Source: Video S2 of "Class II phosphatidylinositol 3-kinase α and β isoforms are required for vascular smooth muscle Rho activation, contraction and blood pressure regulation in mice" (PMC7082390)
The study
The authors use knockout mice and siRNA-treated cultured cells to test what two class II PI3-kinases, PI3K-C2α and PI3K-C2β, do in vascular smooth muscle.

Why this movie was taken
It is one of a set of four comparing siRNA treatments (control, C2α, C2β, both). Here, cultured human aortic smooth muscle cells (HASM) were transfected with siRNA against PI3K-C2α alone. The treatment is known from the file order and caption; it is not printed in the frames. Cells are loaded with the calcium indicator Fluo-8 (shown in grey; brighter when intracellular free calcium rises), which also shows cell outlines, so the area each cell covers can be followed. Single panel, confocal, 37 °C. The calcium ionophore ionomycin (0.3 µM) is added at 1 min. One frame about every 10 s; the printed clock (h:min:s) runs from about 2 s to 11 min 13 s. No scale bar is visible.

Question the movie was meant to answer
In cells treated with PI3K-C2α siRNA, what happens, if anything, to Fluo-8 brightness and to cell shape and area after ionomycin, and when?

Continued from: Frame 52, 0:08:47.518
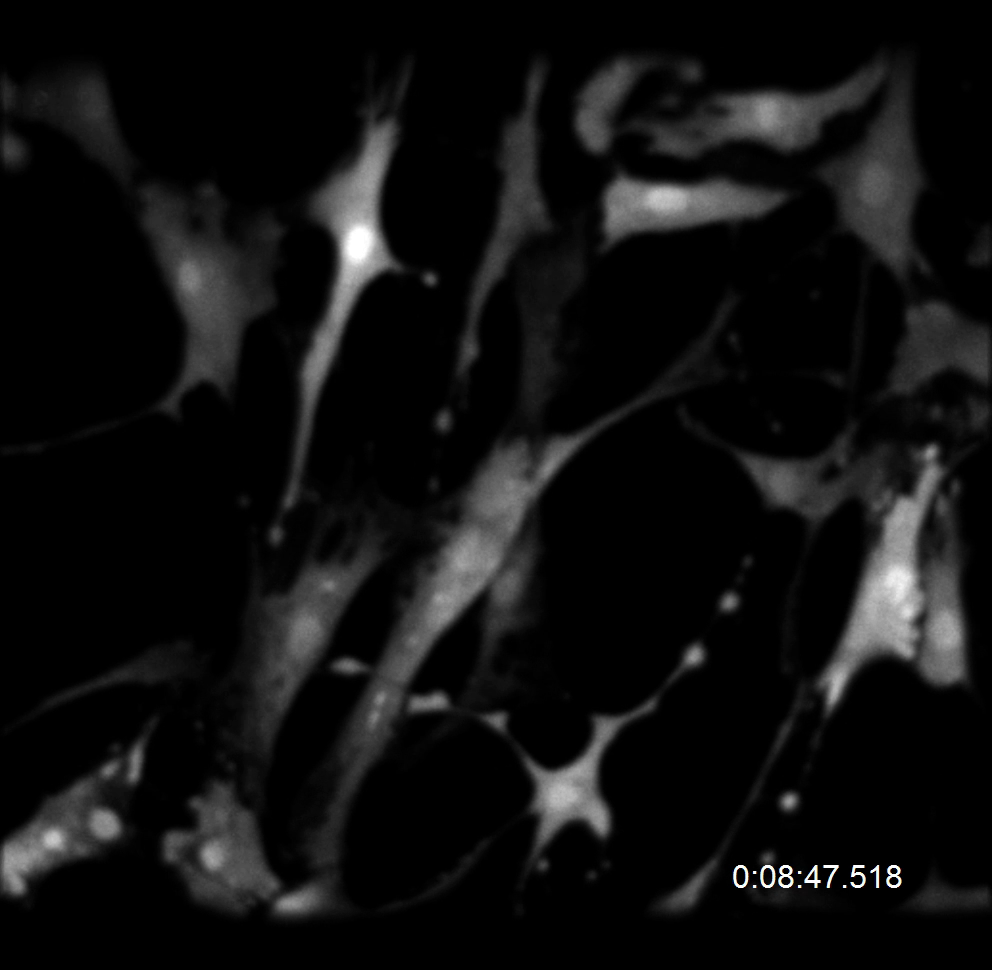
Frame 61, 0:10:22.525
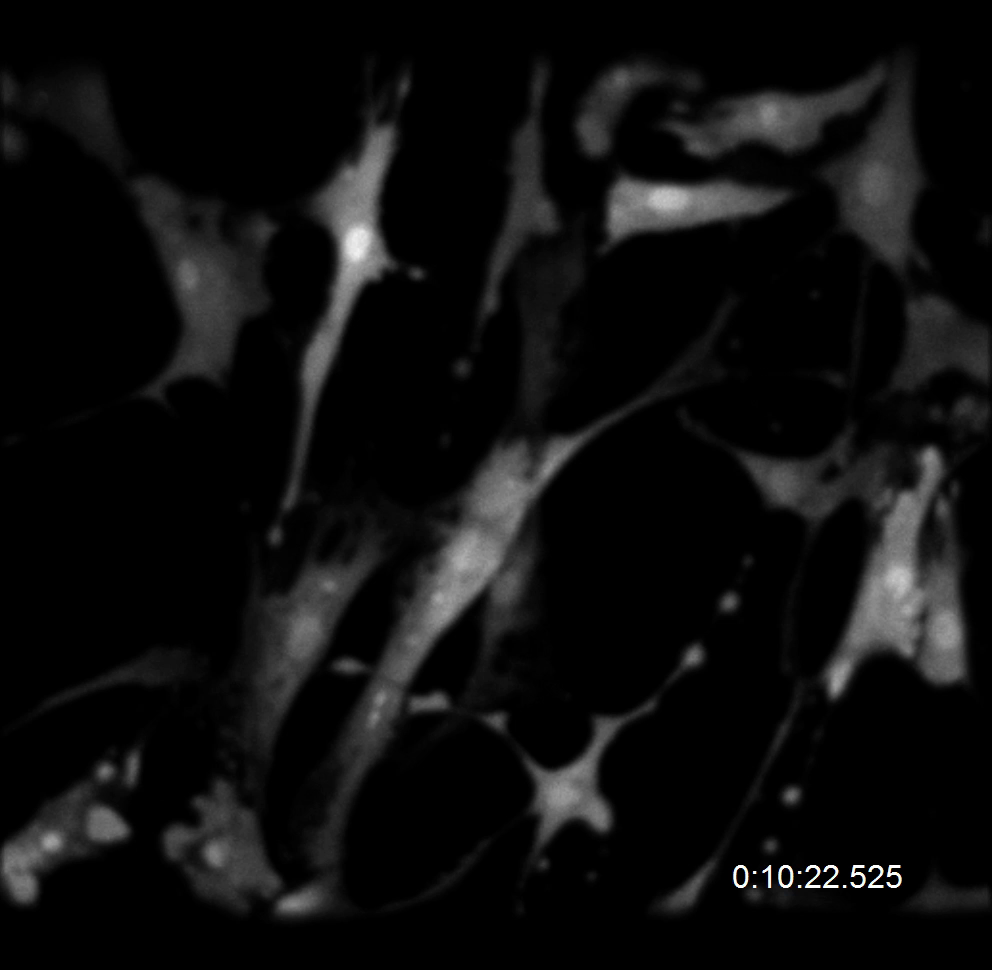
Fluo-8 fades further in most responders while shape loss stays local, about 9 min 30 s after ionomycin was marked. The upper spindle, whose nuclear region had stayed very bright, now dims although it remains about 30% above its pre-addition level. The right-hand spindle falls to about three quarters of that level and the stellate cell to about two thirds, so dye loss or bleaching must be suspected and the decline should not be read as calcium recovery. The central spindle, steady near its starting brightness, shows that the loss is not uniform; leakage from individual cells is one possibility. These cells keep most of their area and main attachments.

Thin margins are still yielding. The cell beside the curved one at the top continues to draw its faint sheet into a lobed edge, widening the gap between them. The dim spindle's tail withdraws further, and its bead moves steadily toward the body as it shrinks and dims, perhaps as its contents drain back.

In the lower-left cell, the probable bleb enlarges by about half, and rounded lobes appear at both ends; its short neighbour also becomes knobbier. Cortical weakening or ionophore stress fits this better than coordinated shortening. After more than nine minutes about 6-10% of the starting territory is vacated, against more than 20% in the companion control siRNA movie. Calcium-to-contraction coupling therefore looks weaker here, though one field per treatment cannot prove it.

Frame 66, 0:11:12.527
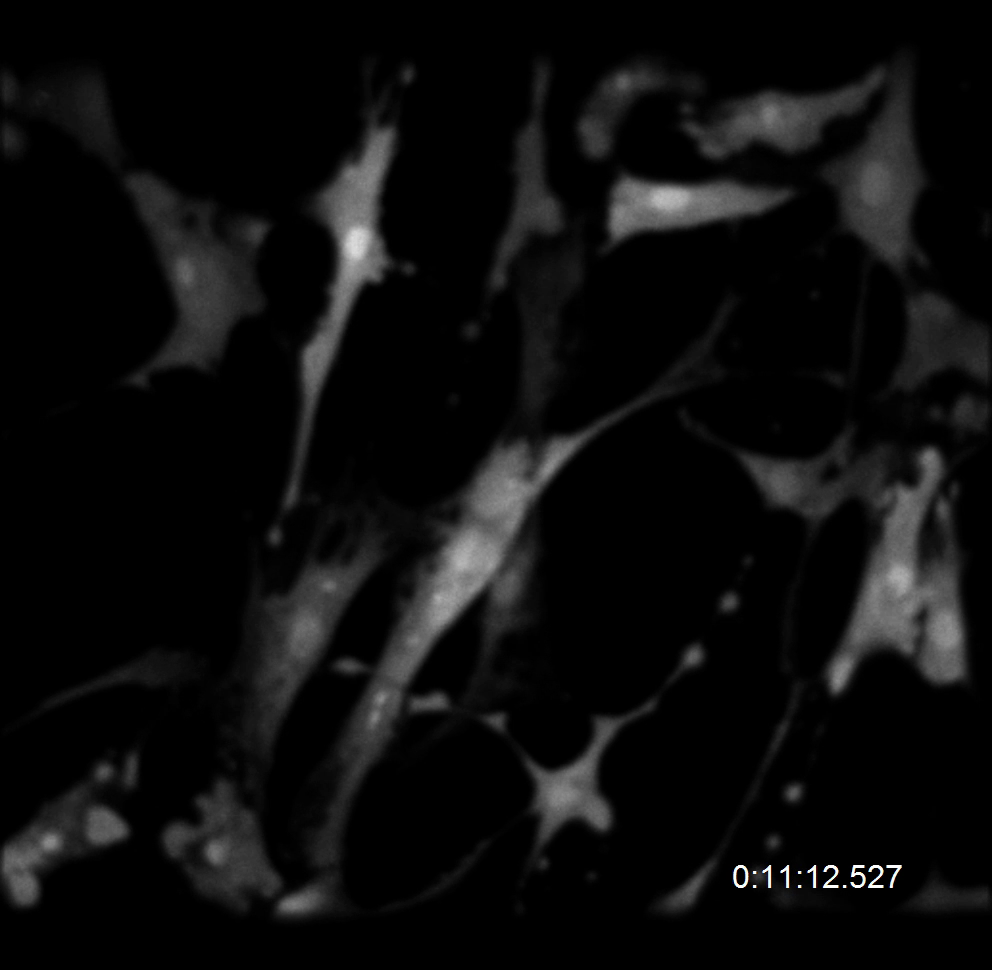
The PI3K-C2α siRNA-treated cells end the recording, about 10 min 20 s after ionomycin was marked, with a calcium response but no general contraction. Over the last 50 s Fluo-8 still falls, by roughly 10% in the upper spindle and 15-20% in the right-hand spindle, which ends well below its pre-addition level, as does the stellate cell at little more than half; dye loss or bleaching probably contributes. These cells and the central spindle keep most of their area.

Tension continues to remodel weakly held margins. The dim spindle's tail shortens steadily while its bead and a fainter one beyond it move toward the body, suggesting that one retracting strand carries both. The broad upper-left cell now draws up its lower attachment, its body shifting slightly the same way, and the lobed cell at the top withdraws further. The upper spindle's side process shortens and its flank grows knobby, probably from local cortical weakening. The lower-left bleb's growth slows markedly.

Calcium entry therefore did not suffice for coordinated shortening here. About 6-12% of the starting territory is vacated, against about a quarter in the companion control siRNA movie and only a few percent when both class II kinases are targeted. Reduced Rho-dependent myosin phosphatase inhibition is a plausible reason for the shortfall, but field-to-field differences in adhesion or contractility remain possible.

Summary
Smooth muscle cells turn calcium into force through calmodulin and myosin light chain kinase, while Rho-Rho kinase signalling restrains the opposing myosin phosphatase. Ionomycin bypasses receptors, so the movie tests calcium entry and its coupling to contraction separately after PI3K-C2α siRNA.

The cells began spread and anchored; one upper-left cell was already retracting by 0:42. Ionomycin was marked at about 0:52. Fluo-8 started to rise in some cells by 1:12 and was up about 20% across the field by 1:22 and 45% by 1:37, with a plateau near 50% around 2:00. Responses then diverged: the central spindle faded by 2:37, the right-hand spindle and stellate cell stayed saturated to about 4:07, and the upper spindle stayed bright to about 8:00. By the end several cells were below their pre-ionomycin brightness, so dye loss or bleaching probably adds to any calcium recovery.

Most cells kept their main attachments to 11:12. A small foot of the stellate cell let go at about 1:37, thin processes beaded from about 2:07, margins and tails retracted locally by about 5:42 and more widely after 8:00, and a probable bleb enlarged in the lower-left cell from about 8:17. Tension and cortical weakening therefore reshaped individual cells without coordinated shortening.

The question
After ionomycin, free calcium rises within about 20-45 s in nearly all cells, unevenly, and Fluo-8 then declines over minutes (1:12, 1:37, 5:42 and 11:12 against 0:52). Most cells keep most of their area: the starting territory vacated since ionomycin is about 1-3% by 4:07, 3-5% by 7:17 and 6-12% by 11:12. The losses are local: the upper-left tail, a thin sheet at the top, the dim spindle's tail, the right-hand tail and the lower-left cells.

In the companion control siRNA movie the figure is also only about 3-4% at 4 min, then climbs to about a quarter by the end. It is about a third with C2β siRNA and a few percent with both siRNAs. So the shortfall here shows only after about 5 min, when control cells shorten. Field-averaged Fluo-8 roughly doubles in control cells and rises by half here, but it also rises by only half in the C2β movie, whose cells retract most, so the smaller calcium signal alone does not explain the weak contraction. The movie answers the descriptive question clearly. It is consistent with C2α loss weakening contraction, but single fields cannot prove it, and it shows nothing directly about Rho; replicates, confirmed knockdown and Rho or myosin phosphorylation measurements are needed.

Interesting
Thin processes bead before cell bodies change. One swelling beside the right-hand tail shrank again between 4:07 and 4:52, and other beads moved toward the body. Control siRNA cells bead too, so this is probably an ionophore effect rather than a knockdown effect. Calcium-dependent microtubule loss with membrane tension could explain it. The beading is clear; the mechanism is a guess. Imaging labelled microtubules and membrane, with taxol or calcium-free medium, would test it.

Calcium time courses differ between neighbours. The central spindle peaked at about 1:47 and then faded, while the upper spindle brightened slowly to about 7:17. Pump capacity, ionophore uptake or knockdown level may vary. I am confident of the differences in brightness, less so of calcium, because cells dimmed even before ionomycin and several saturated. A ratiometric sensor, nuclear marker and single-cell PI3K-C2α staining would help.

The lower-left cells become lobed late, with one probable bleb enlarging quickly until about 10:22 and slowly after. This may mean cortical detachment or ionophore injury rather than contraction; both cells also fall well below their starting brightness, as leaking cells would, and large blebs appear in the control movie. I am moderately sure it is a bleb. Membrane and actin reporters, a viability dye, blebbistatin and vehicle controls would distinguish these.

